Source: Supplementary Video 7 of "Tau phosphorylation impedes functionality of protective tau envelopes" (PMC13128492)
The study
The authors use purified proteins and living cultured cells to examine how tau binds microtubules and whether phosphorylation of tau alters that binding. In cells, they use fluorescence recovery after photobleaching (FRAP) to assess tau turnover on microtubules.

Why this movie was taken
It is the control condition, an IMCD-3 cell overexpressing full-length GFP–tau without added kinase; other movies show a truncated tau or tau with the kinase Cdk5/p25. The cells also carry mScarlet–tubulin, but only GFP–tau is filmed, shown here in greyscale in one panel (the caption calls it cyan). Brighter means more GFP–tau. Spinning-disk confocal, 37 °C, 100 ms exposures, one frame about every 0.5 s. A small circular region (0.5 µm diameter according to the methods) is bleached at t = 0; its position is not marked in the first and last frames. The printed clock runs from -9 s to 21 s. Scale bar 5 µm.

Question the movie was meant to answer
After a small region is bleached, does the GFP–tau signal on microtubules there change over the following seconds, and if so how fast and how completely?

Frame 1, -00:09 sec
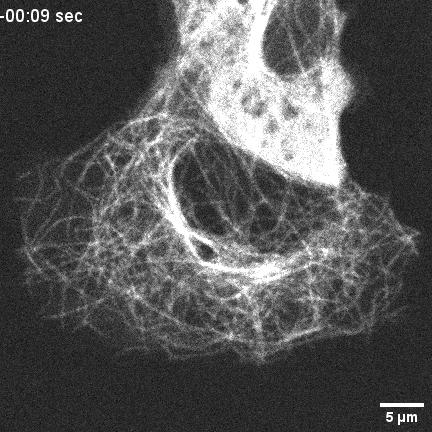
GFP–tau is decorating the microtubule array of a kidney collecting-duct epithelial cell, whose thin filaments run through the cytoplasm to the cell margin. Tau is known to bind along the outside of the lattice through its repeat region and flanking sequences, each contact weak, and overexpression can bundle microtubules. That probably explains the thick, bright band curving around the dark nucleus, although closely packed microtubules alone would also look brighter. Fine filaments crossing the nuclear area probably lie above or below the nucleus, which otherwise largely excludes tau. The adjoining, far brighter cell probably expresses much more GFP–tau; faint streaks show some bound tau there, but much of its signal lies at or near the display limit, so bound and soluble tau are hard to separate. Its dark holes are probably vesicles or other organelles that exclude tau.

This is the state before bleaching, with no added kinase. A steady filament pattern does not mean that the same molecules stay bound: tau may be leaving and rebinding continuously. Bleaching will permanently darken the GFP in a small spot without removing the tau, so signal can return only if unbleached molecules come in, by exchange with the soluble pool, diffusion along the lattice, or movement of microtubules. A persistent dark spot would instead indicate stably bound tau.

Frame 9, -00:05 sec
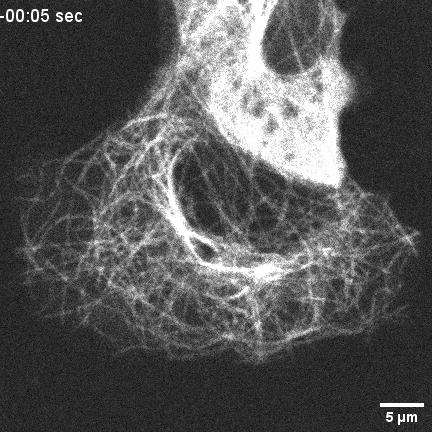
The GFP–tau coat is holding steady before the bleach: over about four seconds the perinuclear band and most long filaments keep their positions and their brightness. At the scale of the whole array, tau loading is therefore roughly constant, with no obvious loss from imaging itself. This fits either a balance of binding and release or long-lived attachment, and the baseline cannot separate them.

The microtubules themselves are not rigidly fixed. Fine filaments in the peripheral cytoplasm and across the nuclear region shift slightly, and a short curved segment beneath the perinuclear band becomes more distinct. Motor forces and cytoplasmic flow probably bend them, though small movements in or out of focus could look the same, and growth or shortening of ends cannot be resolved here. This matters for what follows, because a filament sliding sideways into a 0.5 µm spot could bring in unbleached tau without any exchange.

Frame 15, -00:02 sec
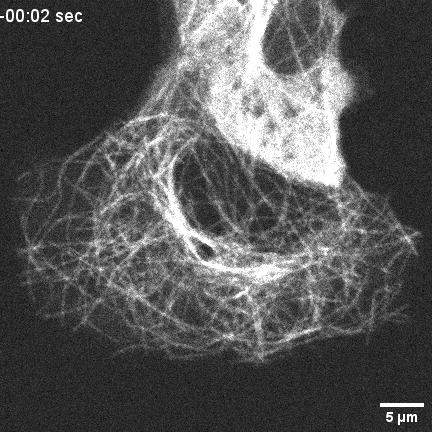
The microtubule array keeps its GFP–tau coat as the bleach approaches, while individual filaments continue to rearrange. The perinuclear band holds its course, but fine filaments over the nucleus and near the cell's outer margin shift gradually and stand out more clearly, and the short curved segment beneath the band, which had become distinct earlier, fades to a stub. The peripheral array brightens by about 4% over these three seconds while the brighter neighbour becomes slightly less saturated. Because these changes go in opposite directions at the same time, a small focus drift, or microtubules bending through the optical section, explains them better than a gain or loss of tau.

The faint streaks in the neighbour's cytoplasm stand out better as its saturation eases. The diffuse signal around them probably includes a large soluble pool, as expected if excess tau outnumbers the available lattice sites. No bleached spot is present yet, so tau turnover remains untested.

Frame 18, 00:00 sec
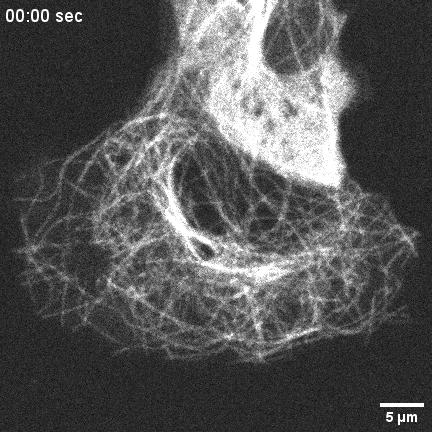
The GFP–tau in one patch of peripheral cytoplasm, between the perinuclear band and the cell margin on the side away from the neighbour, has just lost most of its fluorescence; about 15–20% of the earlier signal remains at its centre. Filaments that crossed this patch until the last frame before the bleach are now almost invisible there, yet stay bright on either side. That abrupt, local loss fits bleached GFP on intact microtubules rather than depolymerisation or tau release, although tubulin is not shown to confirm it.

The darkened zone is about 4.5 µm across at half depth, far wider than the 0.5 µm circle in the methods. Its border is fairly sharp: the loss gives way to nearly full signal within about 1 µm. Light spreading beyond the target therefore seems a likelier cause than bleached tau diffusing far outward during the pulse, which should leave a gradual slope, though one frame cannot prove it. My earlier concern about filaments sliding into a 0.5 µm spot weakens, because small sideways shifts could refill only the edges. The surrounding array remains well labelled, leaving a large supply of fluorescent tau, but no recovery can be judged yet.

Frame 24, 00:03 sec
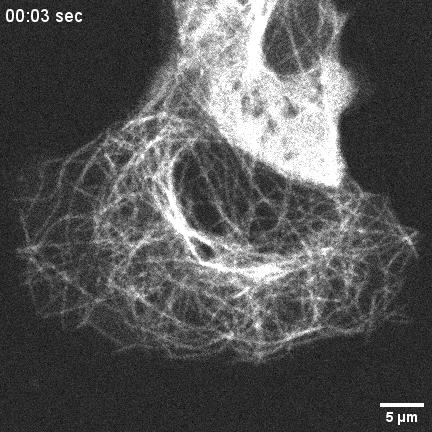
Unbleached GFP–tau has begun to enter the bleached patch, but most of the lost signal is still missing at 3 s. Relative to the unbleached array, the patch rises from about 17% of its earlier brightness to about 25% in the first half second, then more slowly to about 38%. The quick first step is probably soluble tau diffusing in. The slower rise includes faint filaments re-emerging along their earlier paths, so some fluorescent tau is binding the lattice and the microtubules there have probably survived the bleach.

For this to happen, bleached tau must leave its sites, or make room beside them. Single-molecule work in neuron-like cells put tau's stay on one site in the tens of milliseconds (PMC9205779), yet the filaments here remain dim for seconds. Probably each molecule rebinds many times before it escapes, or part of the tau is held much longer in this cell. The border of the dark zone stays where it was and the centre brightens about as much as the inner edge. That favours exchange with the soluble pool over labelled tau creeping in along the lattice, or microtubules sliding or growing into the patch.

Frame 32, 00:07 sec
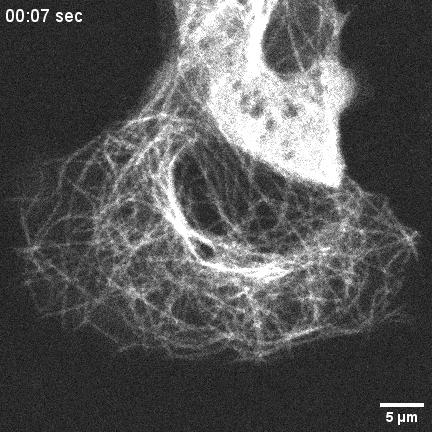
The GFP–tau exchange at the bleached site continues at a slowing pace: between 3 and 7 s the patch rises from about 38% to about 48% of its earlier brightness, compared with the unbleached array. Its filaments are now traceable and follow nearly the same pattern as before the bleach, so labelled tau is returning to the same microtubules. They remain less than half as contrasted as they were, and the patch is still visibly dim, so a substantial share of the tau there has not yet been replaced.

The recovery time is not simply tau's dwell time, because escaping molecules can rebind nearby before they mix away. Still, the dark zone fills across its whole width without narrowing from its edges. This suggests that release from the lattice, more than slow transport into the patch, limits the rate.

Elsewhere the microtubules keep rearranging: the curved filament beside the nucleus weakens while the parallel strands over it persist, probably through bending or focus shifts. The perinuclear band stays strongly labelled.

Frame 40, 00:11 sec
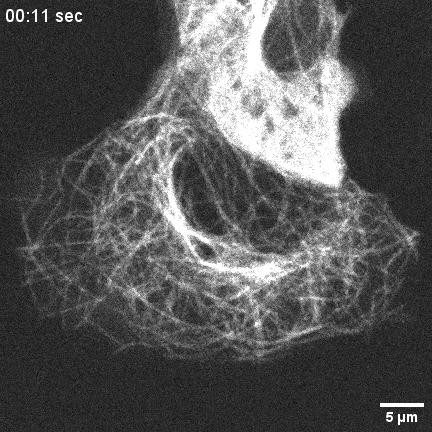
GFP–tau exchange is still adding a little labelled tau to the bleached cytoplasm: from 7 to 11 s it creeps from about 48% to about 54% of its earlier brightness, a step comparable to the fluctuations of unbleached regions. The patch is still clearly dimmer than it was before the bleach, so this slow-down is not yet the balance expected once bleached tau has fully mixed with the cell's much larger fluorescent pool.

The filaments carry most of the deficit. Their brightest stretches hold only about half their earlier signal, whereas the fainter haze between them has regained more. A soluble pool that refills quickly beside lattice-bound tau that is replaced slowly would give this pattern. It points to a sizeable slowly exchanging fraction, probably tau held by many contacts at once or by its neighbours on the lattice, though this movie cannot tell which.

The microtubules keep their overall layout, including the perinuclear band and the strands across the nucleus, while finer filaments beneath the band shift modestly, probably by bending or focus change. Loss of filaments from focus is therefore a poor explanation for so large and local a deficit.

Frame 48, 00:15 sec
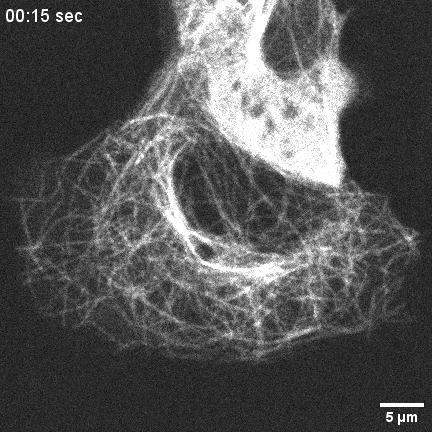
GFP–tau in the bleached cytoplasm is still being replaced slowly: from 11 to 15 s the patch rises from about 54% to about 60% of its earlier brightness relative to the array. Its filaments gain a little contrast but stay about half as distinct as before the bleach. The surrounding array dims by only about 3% over the same seconds, so loss from imaging or focus cannot account for the missing signal. The perinuclear band stays strongly coated.

The microtubules also keep moving. At the thin outer margin, a curved filament straightens and others change course or come into view, while over the nucleus the main strand persists as the finer strands beside it shift. Bending under motor forces, or movement through the focal plane, probably explains most of this. Some growth at filament ends is possible, and tau binding to new lattice could make a fresh segment visible, so tau signal alone cannot separate the two. In the neighbour, the tau-excluding holes shift slightly and change shape, consistent with mobile organelles.

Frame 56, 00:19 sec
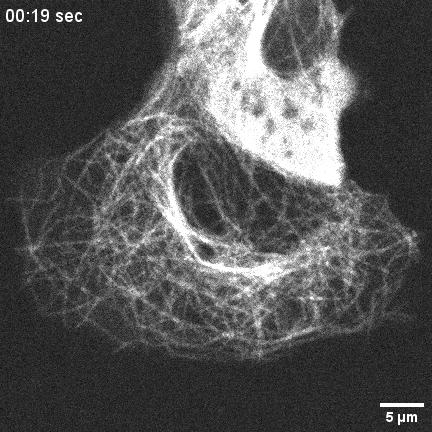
GFP–tau recovery in the bleached cytoplasm shows no further clear gain from 15 to 19 s: the patch stays near 60% of its earlier brightness relative to the array, while unbleached regions analysed the same way stay near their starting level. Its filaments remain visibly weaker than before the bleach. About half of the signal lost has returned, so this cell probably holds a mobile pool together with tau that exchanges too slowly to be replaced within 20 s. A true plateau and a very slow continuing rise cannot be told apart over four seconds.

The microtubules continue their gradual rearrangement. The looped filaments at the neighbour-facing side of the nucleus lose contrast while the main strand over it persists, and fine filaments at the outer margins shift course, again probably through bending or focus change.

This slow, partial recovery leaves room to detect a weaker grip. If phosphorylation loosens tau, the patch should refill faster and further; in neurons, phosphomimetic tau recovered about twice as fast as normal tau, with characteristic times near 2.4 and 4.6 s (PMC13619133). This movie alone cannot test that.

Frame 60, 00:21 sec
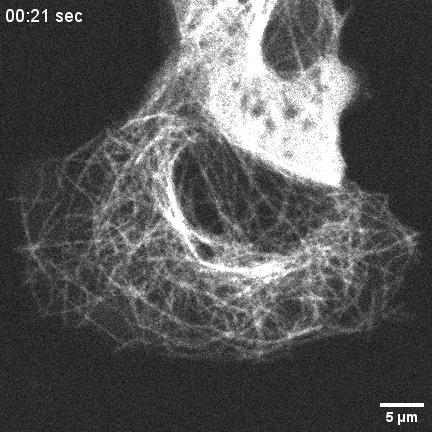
The GFP–tau coat in the bleached cytoplasm is still incomplete as the movie ends: the patch stands at a little over 60% of its earlier brightness relative to the array, and the small rise in the last two seconds is within the fluctuation of unbleached regions. Filaments cross it along much of their earlier pattern but with about half their former contrast, while the perinuclear band and main strand over the nucleus persist. Fine filaments near the outer margin sharpen or fade slightly, no more than they flickered before, so this is not evidence of microtubule growth.

For this control cell, the tau signal returns slowly and only in part. A single-exponential fit gives a half-time of roughly 4–6 s and a mobile share of about half to 60%, but 21 s is short for fixing either. The rest is probably tau that exchanges more slowly than the movie can follow.

Two limits remain. Overexpression probably enlarges the soluble pool available for replacement, so tau at natural levels might refill the lattice differently. "No added kinase" also does not mean unphosphorylated, because the cell's own kinases may already modify some of this tau.

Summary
Tau coats this cell's microtubules through contacts that exchange, but part of the coat is replaced slowly. From -9 to -2 s, GFP–tau marked a stable array, with a thick band around the nucleus and finer filaments that bent or shifted focus. At 0 s, bleaching darkened a patch of peripheral cytoplasm about 4.5 µm across, leaving about 17% of its earlier signal, while filaments on either side stayed bright. Relative to the array, the patch rose to about 25% at 0.5 s, 38% at 3 s, 48% at 7 s and 54% at 11 s, then stayed near 60% from 15 to 21 s. The same filaments reappeared, with about half their former contrast, so the microtubules probably survived. Unbleached tau probably diffused in through the cytosol and bound as bleached tau left; the patch brightened across its width rather than shrinking from its edges, which argues against lattice diffusion or sliding as the main route. The band stayed strongly coated throughout.

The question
Yes, the GFP–tau signal changes, but recovery is slow and incomplete. A fit gives a half-time of roughly 4–6 s, with about half to 60% of the lost signal returning; unbleached regions stayed near their starting level, so imaging loss or focus does not explain the deficit. The movie therefore answers the question for this cell, with three limits: 21 s cannot separate a truly fixed fraction from a very slow one, the values come from displayed brightness, and this is one overexpressing cell. In the companion movies, the cell with Cdk5/p25 and the cell with truncated tau regained about 80% by 3 s and close to 90% later, with half-times near 1 s. One cell of each kind agrees with weaker retention in both, but cannot establish it.

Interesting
The bleached patch is far wider than the nominal 0.5 µm, yet its border is only about 1 µm wide and does not move. In the companion cells the loss slopes away over about 6 µm. Stray bleaching light probably sets the patch here, while faster-moving tau probably blurs it there. I am confident of the widths but not the cause. Bleaching fixed cells would show the optical spot, and varying spot size in live cells would separate diffusion from binding.

Tau-coated filaments converge at a few persistent points on the cell margin, and one curved filament leading to such a point is straighter by 15–21 s. Microtubule tips may be held at adhesions or retraction-fibre bases. The convergence is clear; anchoring is a guess. Imaging paxillin and EB1 with tubulin would test it.

The slow fraction is far longer-lived than the tens of milliseconds reported for tau's stay on one site in neuron-like cells (PMC9205779). Repeated rebinding, or cooperative tau assemblies of the kind described on microtubules in neurons (PMC13619133), could hold it. The partial recovery is clear; the mechanism is a guess. Longer recordings, and single-molecule tracking in this cell type, would test it.

